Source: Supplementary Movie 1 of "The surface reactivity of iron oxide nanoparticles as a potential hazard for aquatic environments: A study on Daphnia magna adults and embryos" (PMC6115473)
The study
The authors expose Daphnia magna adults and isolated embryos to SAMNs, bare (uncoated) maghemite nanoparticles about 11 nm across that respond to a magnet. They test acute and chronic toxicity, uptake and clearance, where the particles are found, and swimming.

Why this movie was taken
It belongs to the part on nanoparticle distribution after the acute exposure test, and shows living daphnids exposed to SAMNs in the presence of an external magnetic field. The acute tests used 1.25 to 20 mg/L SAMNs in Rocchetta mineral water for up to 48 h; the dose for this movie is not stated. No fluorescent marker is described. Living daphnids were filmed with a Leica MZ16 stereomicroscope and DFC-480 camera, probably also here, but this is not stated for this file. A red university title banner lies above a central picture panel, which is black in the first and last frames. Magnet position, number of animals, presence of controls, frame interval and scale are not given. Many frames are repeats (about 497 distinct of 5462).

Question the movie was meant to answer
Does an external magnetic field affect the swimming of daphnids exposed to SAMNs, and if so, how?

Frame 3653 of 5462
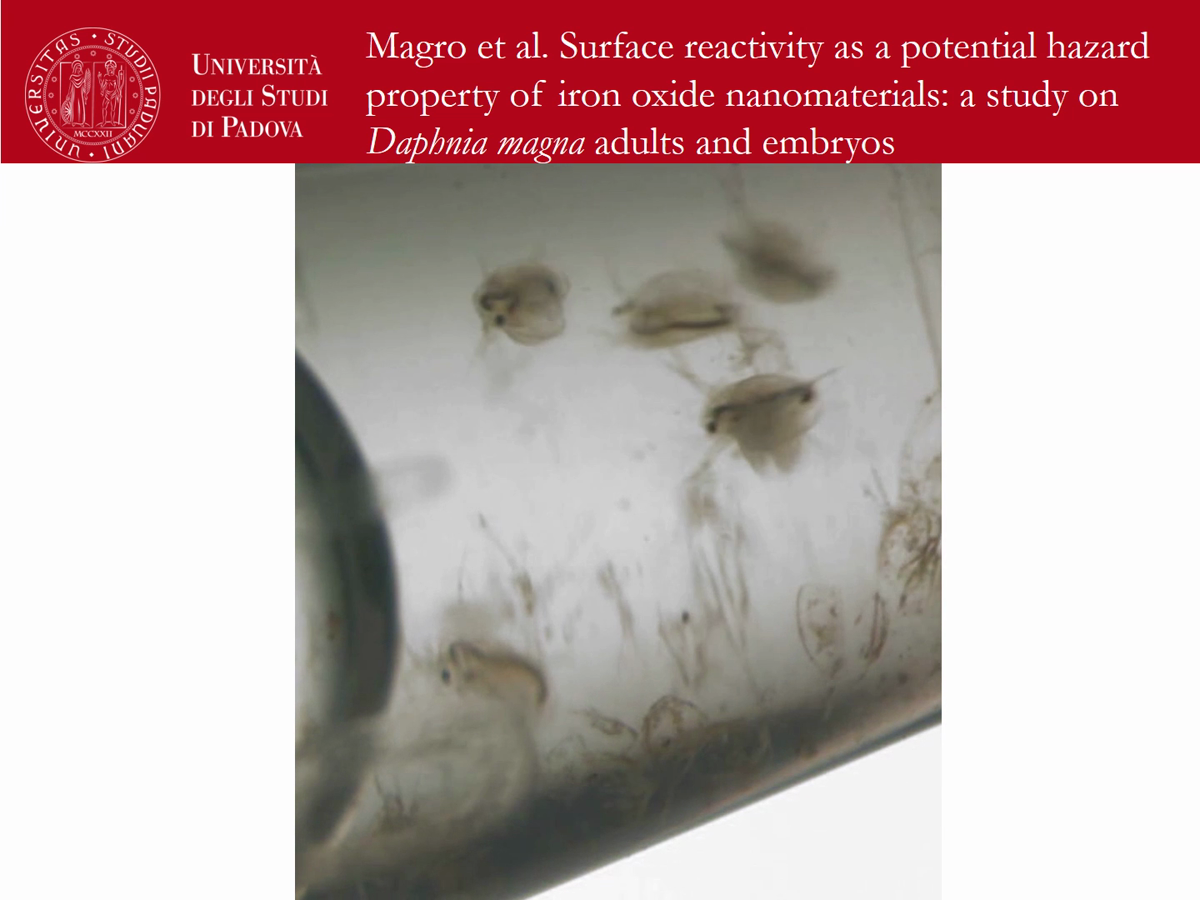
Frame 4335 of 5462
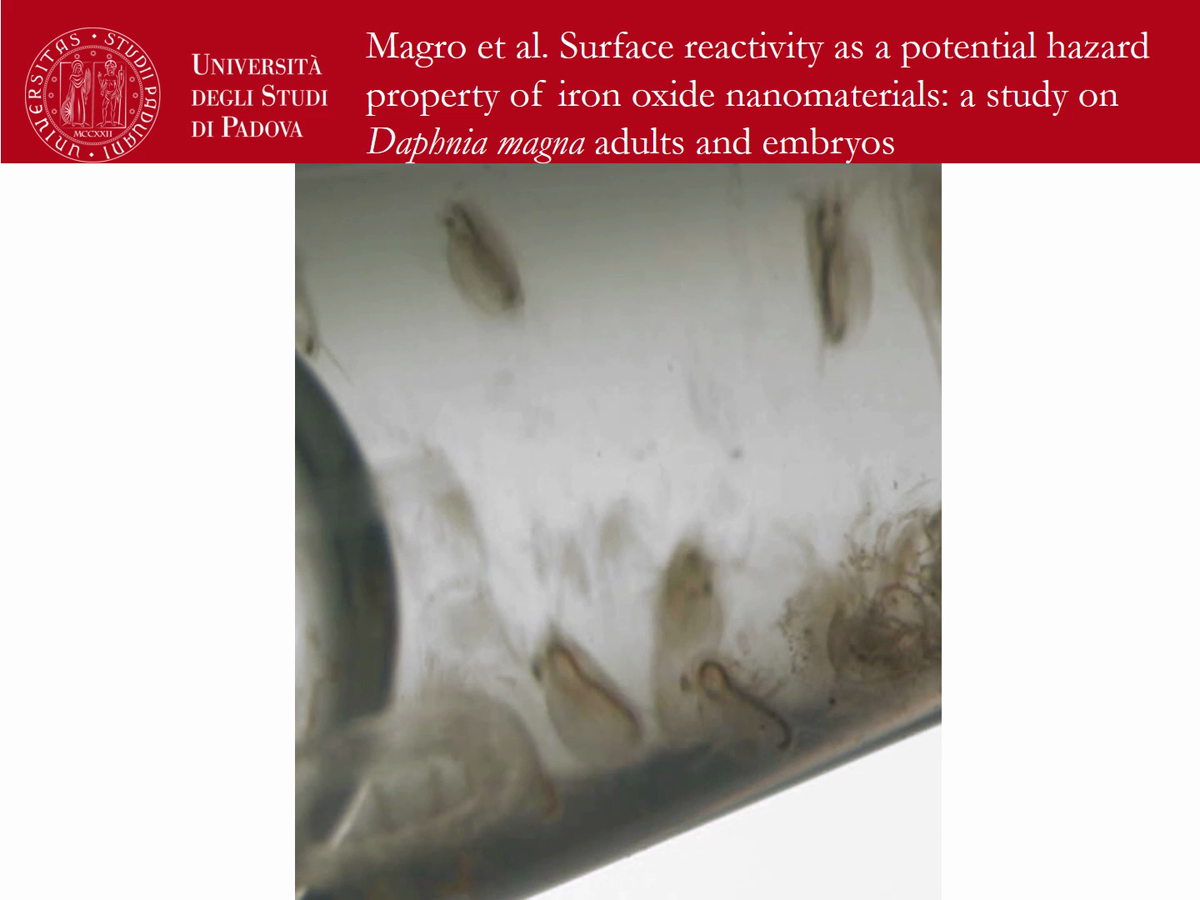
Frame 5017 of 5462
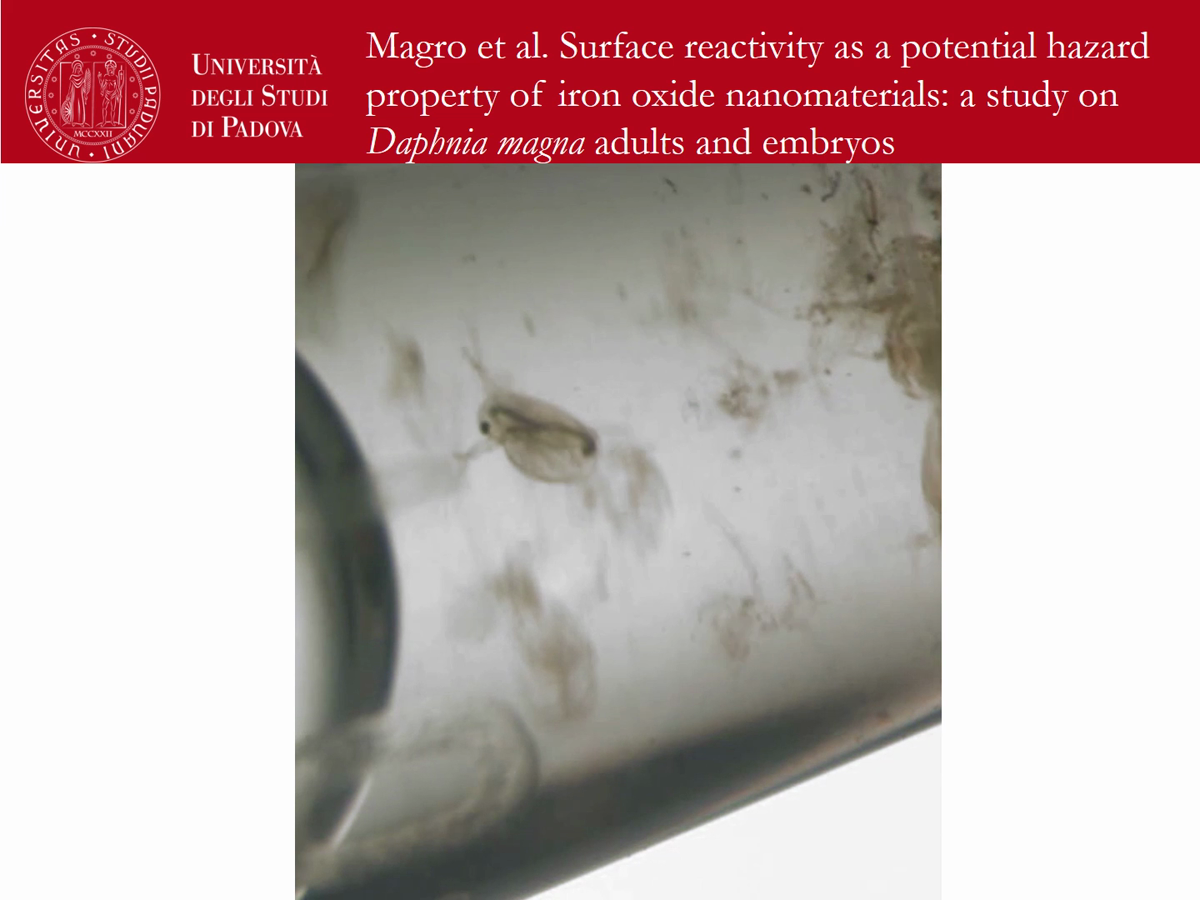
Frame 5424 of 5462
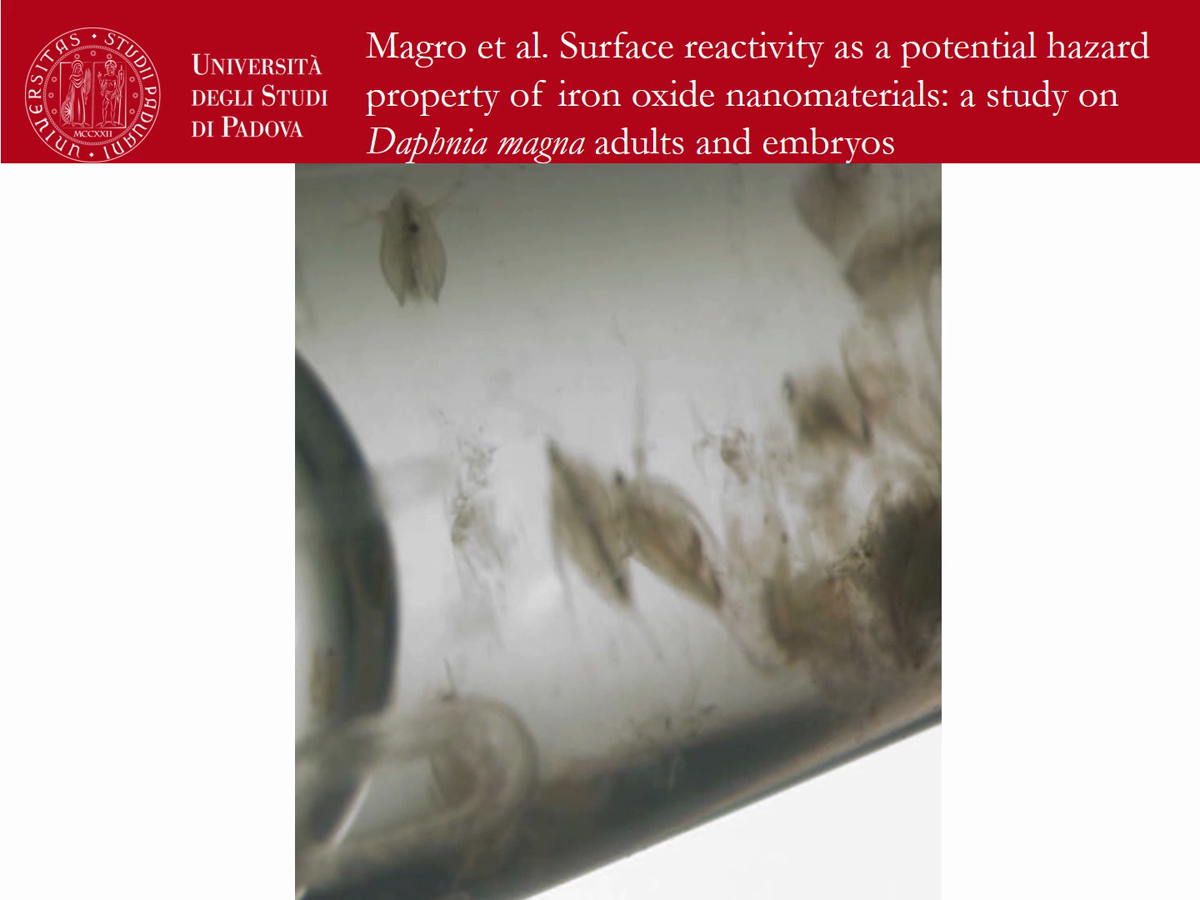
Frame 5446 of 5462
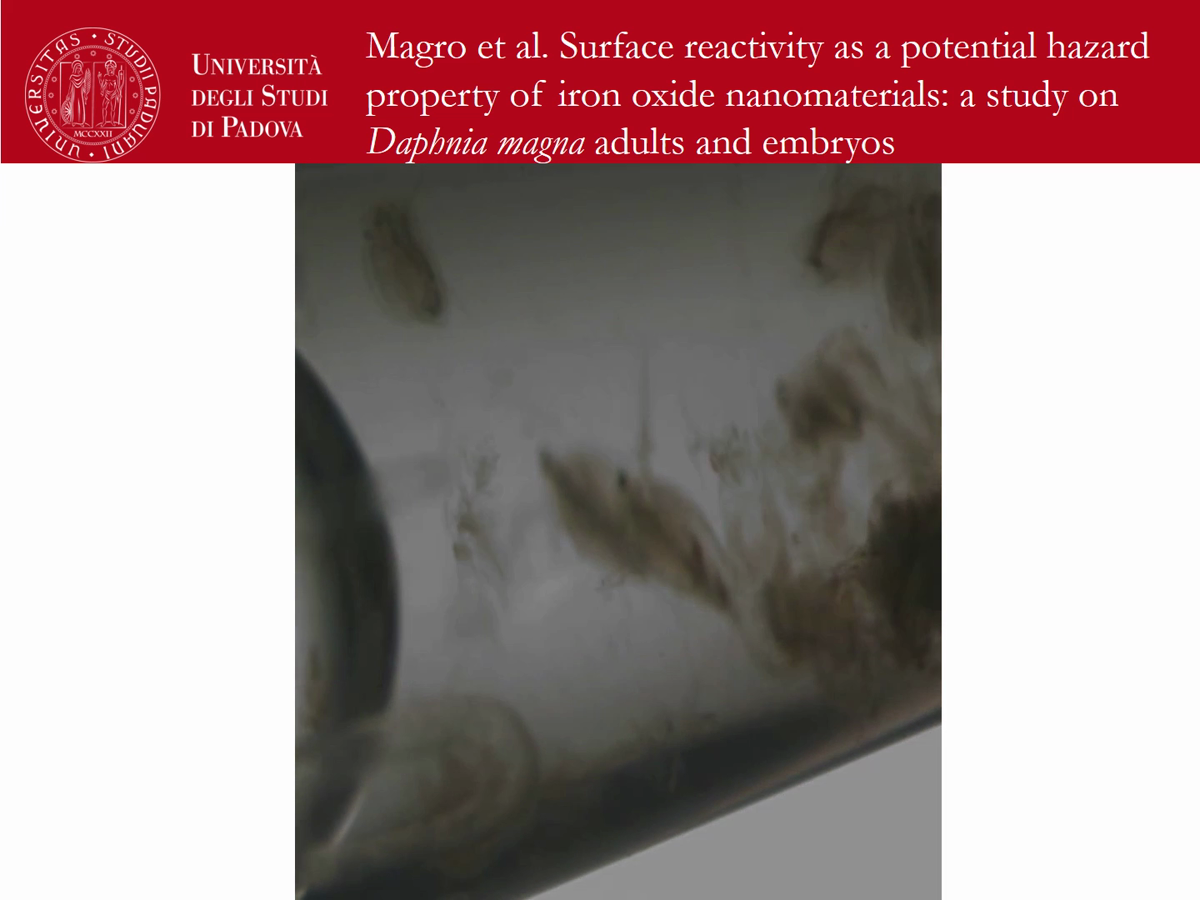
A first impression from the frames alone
Daphnids near the gathered material mostly lie tail-first toward it, heads pointing away. In several separate frames the eye lies on the side away from the tangle and the hind end points to it: the level animals at 3653, the one in the tangle at 3898, the level one at 4833, the mid-water one at 5017, and the slanted animals at 5301 and 5424-5446. Torque on a soft magnetic gut should align the body axis without choosing head or tail. A consistent polarity would need something more: a heavier load in the hind gut or on the tail spine pulled by the gradient, or an animal swimming away while being dragged backward. The notes describe alignment but not this polarity. The sampled frames are few, at least one animal (3118) may face the other way, and the magnet is not seen directly.

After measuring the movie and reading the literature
Water fleas tip head-down under gathered magnetic material
In one film of water fleas carrying magnetic iron oxide, the animals usually kept their tails toward the gathered magnetic material (100 of 117 views), and heads dropped below tails far more often when it lay above them (15 of 24 views) than below them (13 of 68), but there was no unexposed control and the magnet's position had to be inferred.

What cannot be tested comes first: there is one movie, no identifiable unexposed fleas in the close view, no anaesthetised or dead animals, and the magnet's position is inferred from where loose dark material gathers. Scoring was by eye and unblinded, and animals recur.

Within those limits, the first reader's impression is right as a count. Tails point toward the gathered material in 100 of 117 views from 59 frames. Seven views point strongly the other way, and the reader's frame 3898-3901 holds two overlapped fleas facing opposite ways.

Much of that count is not evidence of magnetism. Daphnia normally hover head-up, so with material on the lower wall the tail points to it anyway (50 of 57). The material was also nearly always to the right of the animal (103 views, against 1 to the left), and heads tended leftward in every state. Sideways polarity, including the reader's level animals, therefore cannot be separated from a constant bias; the horizontal correlation is only 0.08. One fixed direction fits the whole set nearly as well as the material does, 0.505 against 0.545.

The informative part is vertical. Heads lie below tails in 15 of 24 views with the material above and 13 of 68 with it below. The difference survives removal of the two highlighted animals and 15% random scoring errors. It recurs as the material moves up and down: 5/7, 9/15 and 6/10 in three right/up episodes, against 4/34, 0/4 and 2/17 in low ones. The first right/up episode, 1/4, does not fit. Two selected fleas turned head-down or levelled out around the time the material moved; one began turning slightly before most of the shift.

The cause is untested. The paper offers a plausible rear load: at its lowest dose, aggregates lay mainly on the tail spine. Two traced moves are tail-first toward the material, as if dragged, but two are head-first away, so motion does not decide between passive drag and active swimming. A thin line from one held tail toward the clump also permits tethering. I favour a rear-weighted pull opposed by swimming, at about even odds.

The source says only that swimming was drastically altered. Figures 2-5 and the supplement text show no polarity; supplement pictures could not be displayed. The nearest opened paper is the source itself; PMC11174764 and PMC13725759 differ in question. What is left as new is a modest, probably mechanical orientation effect in this one film.

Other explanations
1. Active swimming away from the pull, or treating it like gravity, about 25%. For: two head-first moves away. Against: two tail-first moves toward and long holds. It can act together with the best explanation; the deciding test (anaesthetised or dead animals) cannot be run.
2. Ordinary head-up posture plus a leftward bias, about 12% as the whole story. For: accounts for most low-material views (50/57 head up) and a fixed direction scores 0.505 overall; horizontal polarity cannot be told from it. Against: it predicts 23/43 right/up views v 34/43, and heads drop when material is above.
3. Tethering by sticky strands, about 10%. For: strands and a line from a tail at 5381-5431. Against: far animals show the pattern as well (21/24, right/up), though blurred strands may be missed.
4. Scoring bias or water movement caused by moving the magnet and material, about 3% as the whole story. Scoring was unblinded and the centroid can include held fleas; random errors do not remove the difference, but biased scoring was not tested.

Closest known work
Nearest opened: PMC6115473 (the source, passages). Same: this movie, altered swimming near a magnet, gut and tail-spine loading. Left as new: the count of tail direction against the gathered material and the change to head-down when it lies above.
PMC11174764 (opened, passages): coated 11 nm maghemite and Daphnia magna; toxicity and morphology; no orientation to a magnet in the passages read.
PMC13725759 (opened, passages): copepods jump away from a suction source at short range; analogue for escape, different animal and force.
Search openings only, not opened: PMC11085091, PMC11277251, PMC9779586.

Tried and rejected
- Head-up posture alone: fits low-material views, fails for right/up views.
- Horizontal polarity test: could not be run, material was left of the animal in only 1 view.
- Near-v-far strength: no increase near the material.
- Motion as decider between drag and swimming: 2 v 2 traced moves, undecided.
- Splice and duplicate check: no exact duplicates among kept frames; large jumps in the close view are the dark object (2961-2971) and the closing fade, plus the opening dissolve.
- Earlier draft listed 3901 among the seven strong exceptions; it is an opposite-facing flea but not below -0.5. Corrected.
- Searches for magnet-held zooplankton found no close match.

